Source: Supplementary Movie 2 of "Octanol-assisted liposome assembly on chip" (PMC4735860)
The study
The authors develop a PDMS microfluidic chip for making cell-sized liposomes. At a six-way junction, an inner aqueous stream and a surrounding stream of lipids dissolved in 1-octanol are pinched off by two outer aqueous streams, giving water-in-octanol-in-water (double-emulsion) droplets. There are no living cells.

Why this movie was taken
It is part of the basic description of the method and shows droplets after they have been made at the junction. The inner phase contains Alexa Fluor 350 and poloxamer 188. The octanol phase carries 2 mg/mL lipid (99.9 mol% DOPC plus 0.1 mol% Liss Rhod PE, a rhodamine-labelled lipid). The outer phase contains poloxamer 188, 15% ethanol and 15% glycerol, and its flow carries droplets downstream. One greyscale fluorescence panel; the channel is not stated but is probably the rhodamine lipid, so brighter would mean more labelled lipid. 200 frames; the printed clock runs from 0.0 to 960.4 ms, about 4.8 ms per frame. Scale bar 20 µm.

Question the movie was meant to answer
How is the lipid-carrying phase distributed in the droplets after they form, and does this differ between droplets or change during the recording?

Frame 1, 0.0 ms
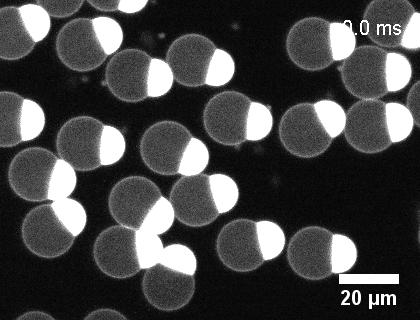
Each droplet is a forming liposome: an aqueous core wrapped in lipid, with the leftover octanol gathered to one side. At the junction, octanol carrying DOPC and a trace of rhodamine lipid encloses the inner solution. Lipids coat both the inner and outer octanol-water interfaces, and in this method the two monolayers are known to zip into a bilayer as octanol withdraws, because bilayer contact lowers interfacial energy. The octanol then collects in a pocket that later buds off (PMC7322398). The experiment asks how far this sorting has gone, and whether it varies between droplets or over about a second.

Sorting is already well advanced. Every droplet seen whole has one intensely bright cap, probably the octanol with its labelled lipid, on a core about 18–19 µm across whose remaining edge is only a thin, faint rim. That fits a bilayer or a very thin octanol film, which this resolution cannot separate. The caps meet the cores at a sharp angle, as expected for partial dewetting, and none has visibly detached. Core sizes are similar, reflecting regular pinch-off. The caps are less uniform: cap and core centres lie about 7.0–7.3 µm apart in measurable upstream droplets and about 7.6–8.2 µm apart in those further downstream, so the older ones are probably slightly further dewetted. Most caps face the same way, perhaps aligned by flow, and some neighbouring caps touch without clear evidence of fusion. The caps are saturated, so their lipid content cannot be compared; the grey cores may be out-of-focus or scattered light.

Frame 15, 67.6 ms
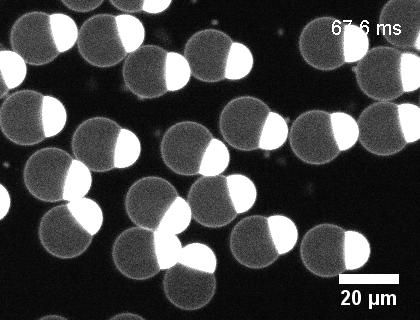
The droplets travel downstream without visibly sorting any further, so over these 68 ms the partly dewetted shape hardly changes while flow moves and turns it. Each measurable cap keeps its size, its sharp angle with the core and its thin-rimmed partner, and none detaches. Dewetting is therefore either much slower than this or paused, and the interval is too short to say which.

Most droplets advance about 4–7 µm, roughly 60–110 µm/s, and some upstream ones go faster, so gaps close: one droplet's cap has come up against the core of the droplet ahead. That leading droplet also swings its cap roughly 13° toward the flow direction, probably under shear. The cores are featureless, so whole-droplet rotation cannot be told apart from a cap sliding around its core.

Touching caps in the clusters keep notched outlines instead of rounding into one drop. Fused octanol this small should round up within milliseconds, so the caps probably only adhere, with lipid and poloxamer resisting coalescence.

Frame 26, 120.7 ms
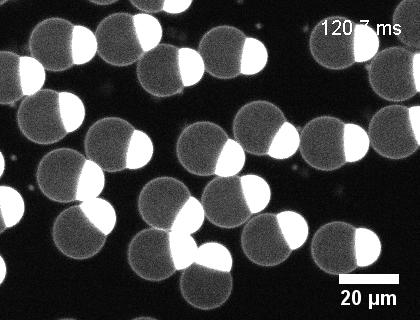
The half-dewetted droplets are being packed together by the flow, and the contacts they make seem to turn them. The furthest-upstream droplets travel at about 110–120 µm/s and the leading ones at about 60–70 µm/s, probably because the leaders sit in slower or more obstructed flow, so gaps keep closing. One incoming cap comes up against the core of the next droplet, whose own cap swings roughly 10° away from it. Further downstream, a droplet caught between neighbours turns about 12° away from the flow direction, while others swing back toward it by 13–16°. Shear alone would explain alignment less well now, so contact forces probably contribute.

Through this jostling, no cap loses its sharp join with the core and none detaches. Most measurable caps stand out no further than before, but two move outward by about 0.15–0.2 µm, including that of a droplet that has just entered, so dewetting may still be creeping forward in some. In the lower cluster, one pair moves nearly 1 µm ahead of the neighbour whose cap touches theirs, yet the caps stay notched, which supports contact without coalescence. Droplets differ in orientation and slightly in how far the cap stands out.

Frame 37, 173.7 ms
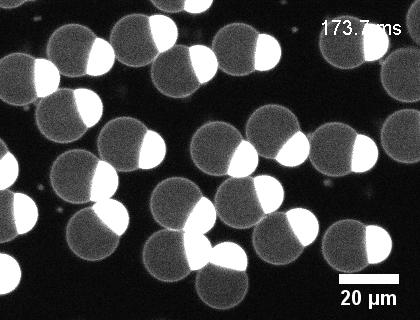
The flow keeps packing the half-dewetted droplets together, and where one runs into a slower one its octanol cap yields by swinging aside rather than detaching. In the downstream chain, a droplet moving at about 80 µm/s closes on one advancing at about 60 µm/s; its cap, already against that core, turns roughly 12° further from the flow direction. The slower droplet shifts about 2 µm sideways and also tilts by about 10°. Upstream, another cap meets the core ahead and swings by a similar angle, so off-centre contact probably supplies the torque.

Fully visible caps keep their sharp join with the core and stand out no further than 53 ms earlier within measurement error, and clustered caps stay notched. The octanol thus remains attached and undivided through 174 ms, with no visible progress toward pinch-off in this interval.

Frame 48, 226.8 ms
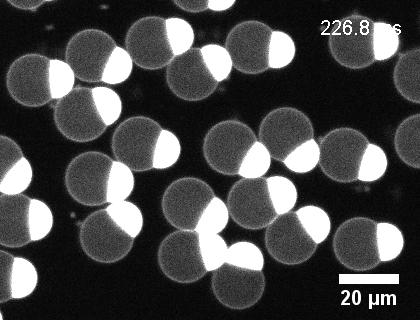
The flow keeps compressing the field of half-dewetted liposomes, and their octanol caps accommodate it by reorienting, not by leaving. Upstream droplets move at about 80–115 µm/s against 60–75 µm/s for the leaders. In the downstream chain, the cap pressed against the core ahead swings roughly 11° further from the flow direction, while that leading core shifts almost 2 µm sideways and its own cap tilts by a similar angle.

Not every cap yields by turning aside. In the upstream file, one cap also turns about 10° from the flow, but toward the core it touches, as the two droplets shift sideways relative to each other. It stays in contact, so weak adhesion may steer caps as well as collision torque, though flow between the droplets could do the same.

The clustered caps remain notched, again arguing against fusion. Droplets entering from upstream carry the same single cap, so the uneven octanol distribution is common to the population. Two downstream caps stand out almost 0.1 µm further than at 174 ms and the rest are unchanged within error, so any further dewetting is slow beside the turning.

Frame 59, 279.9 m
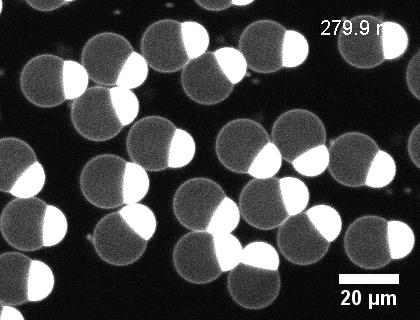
The octanol caps now slide past one another while still touching, so whatever holds them together is too weak to lock their droplets in place. In the lower cluster, the droplet whose cap rests against a core ahead advances at about 70 µm/s, while the pair beside it moves at about 95–100 µm/s and gains roughly 1.3 µm on it. Their caps keep a clear notch through this slip, which argues against fusion more strongly than a notch alone. The lubricated, surfactant-coated contact probably shears.

Upstream, two neighbouring caps come together, or nearly so, without visibly merging. In the downstream chain, compression keeps turning the middle droplet's cap: it swings another 8–10°, to about 60° from the flow, while the leader slips about 1.4 µm sideways.

Even at this angle the cap keeps its sharp join with the core. Contact thus changes cap orientation far more than cap shape: the measurable caps stand out only 0.02–0.08 µm further over this interval, close to the measurement limit.

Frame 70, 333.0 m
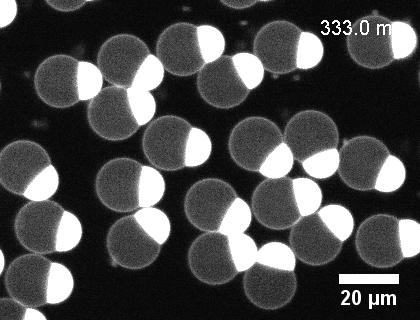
The half-dewetted droplets now relieve crowding by spreading sideways as well as turning, while their contacts hold. In the upstream file, the droplet whose cap rests on the core ahead keeps pace with it at about 100 µm/s and shifts roughly 1.2 µm sideways; its cap swings about 4° back toward the flow and still touches, or nearly touches, that core. No octanol is drawn out at the contact, so cap and core probably slide on a thin water film without octanol bridging them. The two neighbouring caps behind it stay together without visibly merging.

Compression continues in the downstream chain, where the middle droplet's cap turns another 5° or so and the leader slips about 1.2 µm aside with little change in its own tilt. Much of the push is therefore taken up by displacement.

In the lower cluster, caps still slip past one another by about 1.2 µm and stay notched, strengthening the case for sheared, unfused contacts. Fully visible caps keep their sharp join, and apart from a droplet just entering they stand out no more than about 0.04 µm further than at 280 ms, so any dewetting is too slow to see within this interval.

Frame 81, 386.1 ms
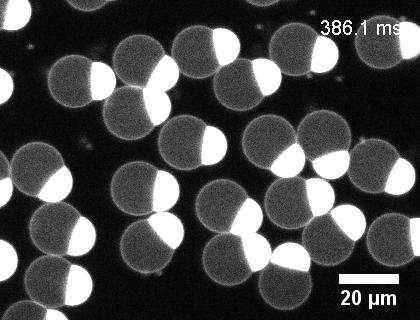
The half-dewetted liposomes keep moving downstream, and their contact-driven turning can go either way. In the upper chain, a droplet wedged between a cap behind and a core ahead swings its tilted cap about 8° back toward the flow. It advances at about 100 µm/s, much like the droplet ahead, so its cap is probably being dragged along that core; shear alignment could contribute.

In the compressed chain further downstream, the middle cap instead turns about 6° further away. Its droplet moves at about 80 µm/s and the leader at about 60 µm/s, while the leader again slips aside by nearly 1 µm. The lower clustered caps slide another 1 µm or so and stay notched.

Newly arriving droplets also carry bright caps, and in one of them the cap moves outward by about 0.2 µm as it turns 7°, so it may still be shedding octanol from around its core; a slight tilt of the droplet could look similar. Caps further downstream keep their sharp join and change by less than 0.1 µm. At 386 ms orientation varies most between droplets, but the octanol distribution is not completely settled.

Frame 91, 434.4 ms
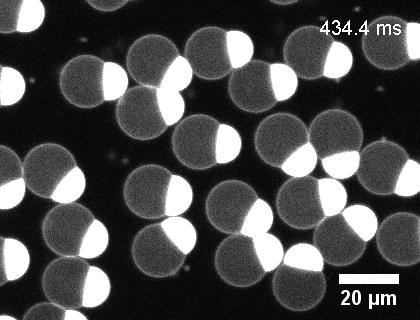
The half-dewetted droplets reshuffle slightly, and both earlier turning trends continue. In the upper chain, the wedged droplet swings its cap another 8–9° toward the flow, to within about 11° of it, at about 105 µm/s, while its cap stays against the core ahead. Shear alignment and friction along that core both remain possible.

In the downstream chain, the turn away from the flow slows: the middle cap gains only about 4–5°, and the leader slips roughly 0.6 µm aside. The leader's core sits near the notch where the middle droplet's cap meets its own core, so cap and leader probably shift together around that contact.

In the file furthest upstream, the lowest droplet moves at about 120 µm/s and the one above it at about 90 µm/s. Their touching cores slip about 1.6 µm past each other while their caps turn by only about 1° and 4°, so contact need not reorient a droplet.

Touching caps in the lower cluster slide another 0.8 µm, still notched. That faster upstream droplet's cap stands out about 0.1 µm further; other fully visible caps keep their sharp join and change little, so dewetting is at most a slow creep by 434 ms.

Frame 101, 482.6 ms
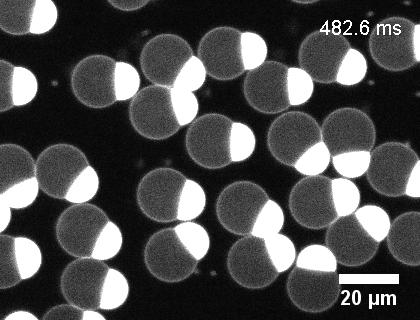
The touching droplet cores keep sliding readily past each other, so their lipid-coated surfaces probably meet through a lubricating water film, not a strong adhesion. In the upstream file, the lower droplet travels at about 130 µm/s and its neighbour at about 95 µm/s. Their cores slip roughly 1.5 µm, much as in the last interval, while their caps turn only about 2°.

In the upper chain, the wedged cap swings another 8°, to within about 3° of the flow. The droplet ahead shifts about 1.3 µm toward it, and its own cap turns about 8° in the same sense. Local shear would turn both alike, and so would friction between droplets that pass each other, so this shared rotation does not tell the two apart.

The middle cap of the downstream chain gains about 6° and now lies almost across the flow. Mid-field, one pair drifts 1–1.5 µm sideways and its caps begin to part, with no octanol thread drawn out. Fully visible caps keep their sharp join, and none stands out measurably further than at 434 ms.

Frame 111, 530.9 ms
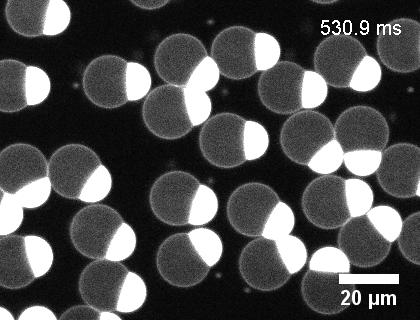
The half-dewetted droplets keep turning in the flow without settling into alignment. In the upper chain, the wedged droplet's cap swings another 7° and passes through the flow direction, ending a few degrees beyond it. The droplet ahead turns about 5° in the same sense and shifts roughly 1.5 µm sideways. Passing through the flow direction weakens the idea that flow holds caps in a preferred orientation; local shear, friction and contact forces could each supply the turn.

In the compressed downstream chain, the middle cap gains about 5° and now lies almost perpendicular to the flow.

The mid-field caps that had begun to part are now separated by a clear gap of roughly 0.7–1 µm. Each remains whole with no visible octanol thread, so that contact was reversible, without coalescence. In the upstream file, the touching cores again slip about 1.4 µm.

Fully visible caps keep their sharp join. Two of them, on the faster upstream droplet and on the lower mid-field droplet, stand out about 0.1 µm further than at 483 ms, while the others are unchanged within error, so dewetting seems to creep on in some droplets.

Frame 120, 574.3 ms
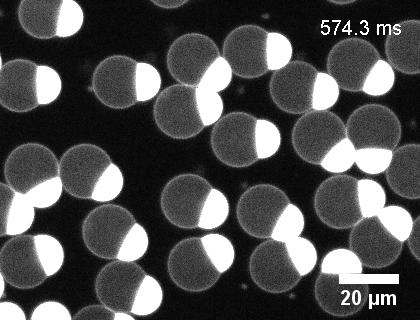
The half-dewetted droplets keep spreading and sliding past each other, and neighbours now turn at very different rates. In the upper chain, the wedged droplet's cap moves about 6° further beyond the flow direction, only slightly slower than before, whereas the droplet ahead almost stops turning although it still shifts about 1.4 µm sideways. Uniform shear should turn both alike, so neighbours or local variations in flow probably set much of this rotation. The middle cap of the downstream chain gains about 4° and now points straight across the flow.

In the upstream file, the touching cores slip another 1.3 µm or so, with about 4° of cap rotation in the faster droplet, consistent with a lubricated contact. The mid-field pair keeps separating, its gap roughly doubling to about 1.5 µm with both caps whole, which confirms that contact was reversible.

Touching caps elsewhere stay notched. Fully visible caps keep their sharp join; on two upstream droplets the cap stands out a little more than 0.1 µm further, and downstream caps hardly change, so further dewetting is slow and uneven.

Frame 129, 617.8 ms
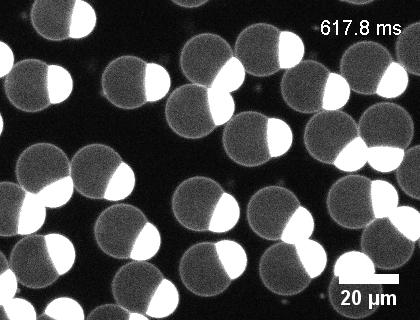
The half-dewetted droplets mostly drift with the flow, and in the two chains their turning has nearly stopped even though several contacts persist. In the upper chain, the wedged cap and the one ahead each change by no more than about 2°, within measurement error, although the droplet ahead still moves about 1 µm sideways. The middle cap of the downstream chain also stays about straight across the flow. By contrast, the faster upstream droplet and the lower droplet of the separated mid-field pair each turn about 5°. Persistent contact therefore neither guarantees rotation nor is needed for it; torque probably depends on local flow, relative speed and neighbour geometry.

In the upstream file, the faster droplet, at about 125 µm/s, slips another 1.5 µm past its neighbour, at about 95 µm/s. Their cores now part, leaving the slower droplet's cap close to or touching the faster core. The cap does not visibly smear, so lubricated contact remains likely.

The mid-field gap widens to about 2.3 µm, and touching caps elsewhere stay notched. Fully visible caps keep their sharp join. In three upstream droplets the cap stands out 0.1–0.2 µm further than at 574 ms, so the octanol is still slowly drawing into its cap there.

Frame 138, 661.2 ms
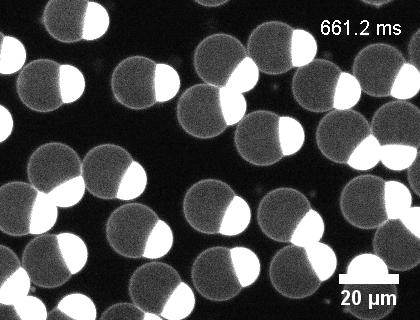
The half-dewetted liposomes keep loosening from one another in the flow. In the upstream file, the faster droplet (about 125 µm/s) moves another 1.7 µm or so ahead of its neighbour (about 90 µm/s), and the slower droplet's cap separates from the faster core, leaving at most a narrow gap. Neither cap stretches or leaves a visible thread, so this cap-core contact was probably lubricated and reversible, like the cap contact that opened mid-field.

The mid-field pair also drifts further apart, to a gap of nearly 4 µm. Downstream of it, two touching caps keep a deep notch while their cores separate by roughly 0.3–0.5 µm; a fused octanol neck should widen, and this one does not. Caps in the upper chain slip about 0.7 µm, also notched.

The wedged cap and the straight-across cap barely turn, but the lower mid-field droplet and the faster upstream droplet each swing their caps about 6° in the same sense with water visible on most sides, so local flow probably turns them. Fully visible caps keep their sharp join. Two newly arrived upper droplets have caps that stand out about 0.15 µm further, while those downstream change by a few hundredths of a micrometre, so dewetting appears slower in older droplets.

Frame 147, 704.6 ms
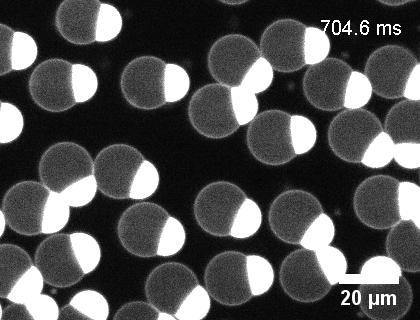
Crowding passes from one neighbour to the next. The faster droplet in the upstream file (about 120–125 µm/s) has cleared its slower partner, leaving a gap of about 2 µm with no thread of octanol. It now closes on the lower droplet of the separated mid-field pair, which moves at about 97 µm/s, until its cap lies close to or just touching that droplet's core.

That mid-field droplet shifts about 1.5 µm sideways and swings its cap roughly 10° to nearly face downstream, while its former partner's cap barely turns. Much of this swing occurs while water still visibly separates it from its neighbours, so contact is not required. Local shear or water squeezed ahead of the approaching droplet probably supplies the torque.

In the upper chain, touching caps slip another 0.8 µm or so and stay notched, as do those of the pair downstream. Fully visible caps keep their sharp join; the two new upper droplets' caps stand out about 0.1 µm further and the others are unchanged within error, so dewetting remains slow and uneven.

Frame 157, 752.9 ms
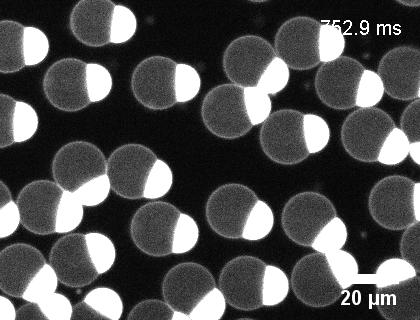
The half-dewetted droplets turn mainly where local flow deflects them, and their octanol caps stay attached as they do. The lower droplet of the separated mid-field pair moves at about 100 µm/s and drifts 1.7 µm sideways. Its cap swings another 14° in the same sense as before, passing through the flow direction. The follower (about 115 µm/s) now rests its cap against, or almost against, that core, but drag from this faster body should turn the droplet the opposite way and push it off, not draw it sideways toward the contact. A droplet ahead of it in the lower cluster drifts about 1.6 µm the same way, and the former partner drifts about 0.7 µm, so a shared sideways current is more likely than collision torque. Near the upper cluster, a droplet with no visible contact also swings its cap about 7°.

In that lower cluster, the drifting droplet's cap pulls away slightly from the cap it touches, and the notch persists, again arguing against fusion. Fully visible caps keep their sharp join. As the mid-field droplet turns, its cap stands out almost 0.2 µm further, and most others gain a few hundredths of a micrometre. That could be dewetting or a slight tilt into view.

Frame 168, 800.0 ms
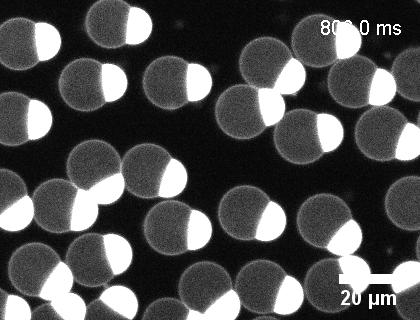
The half-dewetted droplets at the lower edge continue to be carried sideways and turned, probably by a local current. The lower mid-field droplet (about 100 µm/s) shifts another 1.1 µm in the same direction and swings its cap about 14° further past the flow direction. Its follower (about 105 µm/s) also turns, by roughly 6° in the same sense; friction where the follower's cap overtakes that core should turn both the other way, so shared shear fits better. Other caps turn the opposite way, including one that swings about 6° without visible contact, so the shear is not uniform across the field.

In the lower cluster just ahead, one droplet moves about 1.9 µm sideways, and its cap-to-cap contact with its neighbour narrows almost to a point. Fused octanol should resist this by widening its neck, so these caps almost certainly only touched. Near the upper edge, one droplet's cap slides about 1.5 µm along a core with little rotation, as expected for a lubricated contact.

Fully visible caps keep their sharp join. On two upstream droplets the cap stands out about 0.1 µm further, so dewetting still creeps on there, at 806 ms.

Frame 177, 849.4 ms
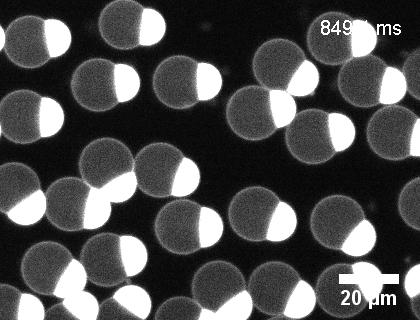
The half-dewetted liposomes complete another clean separation. In the lower cluster near the scale bar, the drifting droplet moves about 1.7 µm more sideways, and its cap parts from its neighbour's, leaving a gap of roughly 1.5–2 µm. Both caps stay whole with no visible octanol thread, so this long-lived contact never fused.

The sideways current now acts unevenly. The lower mid-field droplet moves only about 0.6 µm sideways and its cap gains about 7°, half its previous turn; its follower turns only about 3°. Weaker turning with weaker drift still fits local shear. Furthest upstream, a droplet shifts about 2 µm the opposite way, sliding its cap along the core ahead with almost no rotation, as a lubricated contact allows.

In the cluster further upstream along the lower edge, a faint speck sits in the narrow gap between one core and a neighbouring cap. It was already present at 806 ms and could be a lipid tether or a trapped droplet, so bridging there cannot be excluded. Fully visible caps keep their sharp join. The cap beside the speck stands out about 0.2 µm further than at 806 ms and most others by less than 0.05 µm, so dewetting advances slowly and not in step.

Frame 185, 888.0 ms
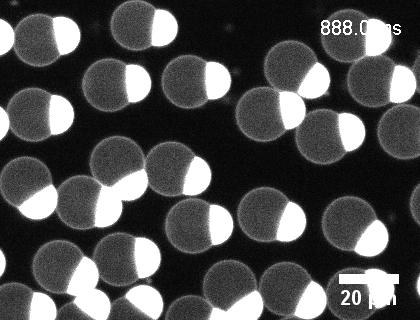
The half-dewetted liposomes lag behind the water around them, which helps explain how the flow can shear and turn them. In the lower cluster, the faint speck moves about 7 µm at roughly 185 µm/s and slips past the adjacent cap, while the droplet beside it advances at only about 110 µm/s. A faint particle in open water near the upper edge travels at a similar speed. Drag from the channel walls probably slows the large droplets, though that is a guess. The last note allowed that the speck might be a lipid tether; its slip past both neighbours makes a free particle or small droplet more likely.

Furthest upstream, the droplet shifts another 2 µm sideways, its cap sliding about 1.3 µm along the core ahead with only a few degrees of turning. Clustered caps stay notched, and fully visible caps keep their sharp join. The cap the speck passes stands out a further 0.1 µm or so, and most others change by only a few hundredths of a micrometre, so no droplet nears pinch-off by 888 ms.

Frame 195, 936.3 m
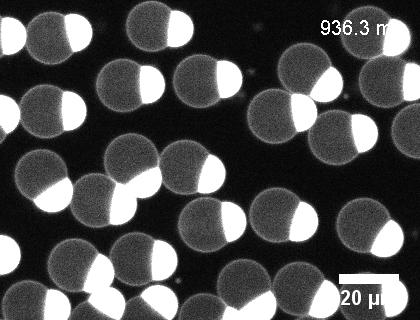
The half-dewetted droplets still slide past each other without losing octanol. Near the upper edge, one droplet moves at about 135 µm/s while its touching or nearly touching neighbour moves at about 85 µm/s. It slips nearly 3 µm along that core, among the largest relative slides so far, and its cap turns only about 7°; rolling without slip would give far more. Friction would turn both droplets the same way, but the neighbour's cap turns about 6° the opposite way, so drag at the contact cannot explain both. Furthest upstream, another cap slides about 1.7 µm along the core ahead with no clear turning. Both fit a thin lubricating film of water.

The speck emerges intact from the lower cluster at about 200 µm/s, well ahead of the droplets (about 100–115 µm/s), so it is almost certainly a free particle, not a tether.

Fully visible caps keep their sharp join. Most stand out slightly further than at 888 ms, by up to about 0.1 µm in the upstream droplets, so dewetting continues too slowly to see by eye over 48 ms.

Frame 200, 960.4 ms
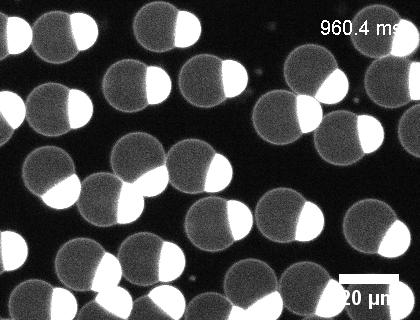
The half-dewetted liposomes end the recording with octanol still held in one attached cap each, while flow rearranges their contacts. Near the upper edge, a droplet moving at about 135 µm/s slips roughly 1.5 µm past its neighbour (about 75 µm/s), with little cap turning. Upstream, a droplet shifts over 1 µm sideways, its cap sliding along the core ahead without clear rotation. Both fit lubricated contacts.

Free specks move at about 110–205 µm/s, each outrunning the droplets beside it. Water therefore probably does pass the droplets, at speeds that vary with place or depth.

Clustered caps stay notched, and fully visible caps keep their sharp join. Across the recording, however, dewetting creeps forward: every droplet measurable for 300 ms or more ends with its cap and core centres further apart, by about 0.1–1.2 µm (typically 0.3 µm), while most caps become slightly smaller and rounder. Tilt could mimic some of this outward shift, but not the narrowing of the cap's base. In this method, octanol pockets separate within seconds to minutes (PMC7322398), so this recording probably samples one slow stretch of that process. Saturated caps could still hide small lipid differences.

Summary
Each droplet is an unfinished liposome: a watery core wrapped by lipid, with the leftover octanol gathered into one cap. From other work, the lipid monolayers on the inner and outer octanol-water interfaces are thought to zip together as octanol withdraws, driving this partial dewetting. Sorting was already advanced at 0 ms. Through 960 ms every fully visible cap stayed attached with a sharp join, but the shape was not quite fixed: caps crept outward, typically by about 0.3 µm and in one newly arrived droplet by over 1 µm, as their bases narrowed slightly.

Flow changed the arrangement much more obviously. Droplets travelled at roughly 50–135 µm/s, collided, slid and turned. One compressed cap swung from about 60° off the flow at 280 ms to nearly straight across it by 574 ms, then held. Another turned back through the flow direction by 531 ms. Touching caps stayed notched, and two cap-to-cap contacts opened without a visible octanol thread (483–531 and about 849 ms). Local shear and contact forces probably both turn droplets, and flow imposes no single lasting cap orientation.

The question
The movie answers this largely. At 0.0 ms and at 960.4 ms, each fully visible droplet has one intensely bright cap, probably octanol with rhodamine lipid, and a thin faint rim around the rest of the core. Droplets differ most in cap orientation, as the 279.9, 530.9 and 752.9 ms frames show, and also in how far dewetting has gone: cap and core centres lie about 6.2–8.4 µm apart. At least six droplets stay in view for the whole recording. All 13 droplets measurable for 300 ms or more show this distance rising, while core radius stays nearly constant, so sorting continues slowly. No pinch-off is seen. Saturated caps hide small lipid differences, the rim could be a bilayer or a thin octanol film, tilt may add to the apparent outward shift, and the channel is unconfirmed.

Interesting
First, dewetting slows without stopping. In the companion movie of droplet formation, octanol gathers into a side cap within a few hundred milliseconds, but here the cap moves out by only a few tenths of a micrometre in up to a second. I am fairly sure of the slow creep, less of its cause. In related octanol emulsions, flow and high poloxamer are thought to oppose dewetting through interfacial tension gradients, leaving partly dewetted states metastable (PMC13102286). Following cap angles for tens of seconds while varying poloxamer and flow would test this.

Second, touching caps do not visibly fuse, and some part cleanly. Lipid and poloxamer probably stabilise a water film between them. I am confident for the contacts that separated, less for those still touching. Mixing droplets with two lipid dyes, and lowering poloxamer, would reveal exchange or fusion.

Third, droplets turn unevenly, sometimes without contact, while free specks often outrun them. Local shear and wall drag may reorient caps and might influence later pinch-off: other work on this method credits surface tension and shear for separation within seconds to minutes (PMC7322398). Tracer beads at several depths, and tracking isolated droplets to detachment at different flow rates, would test it.

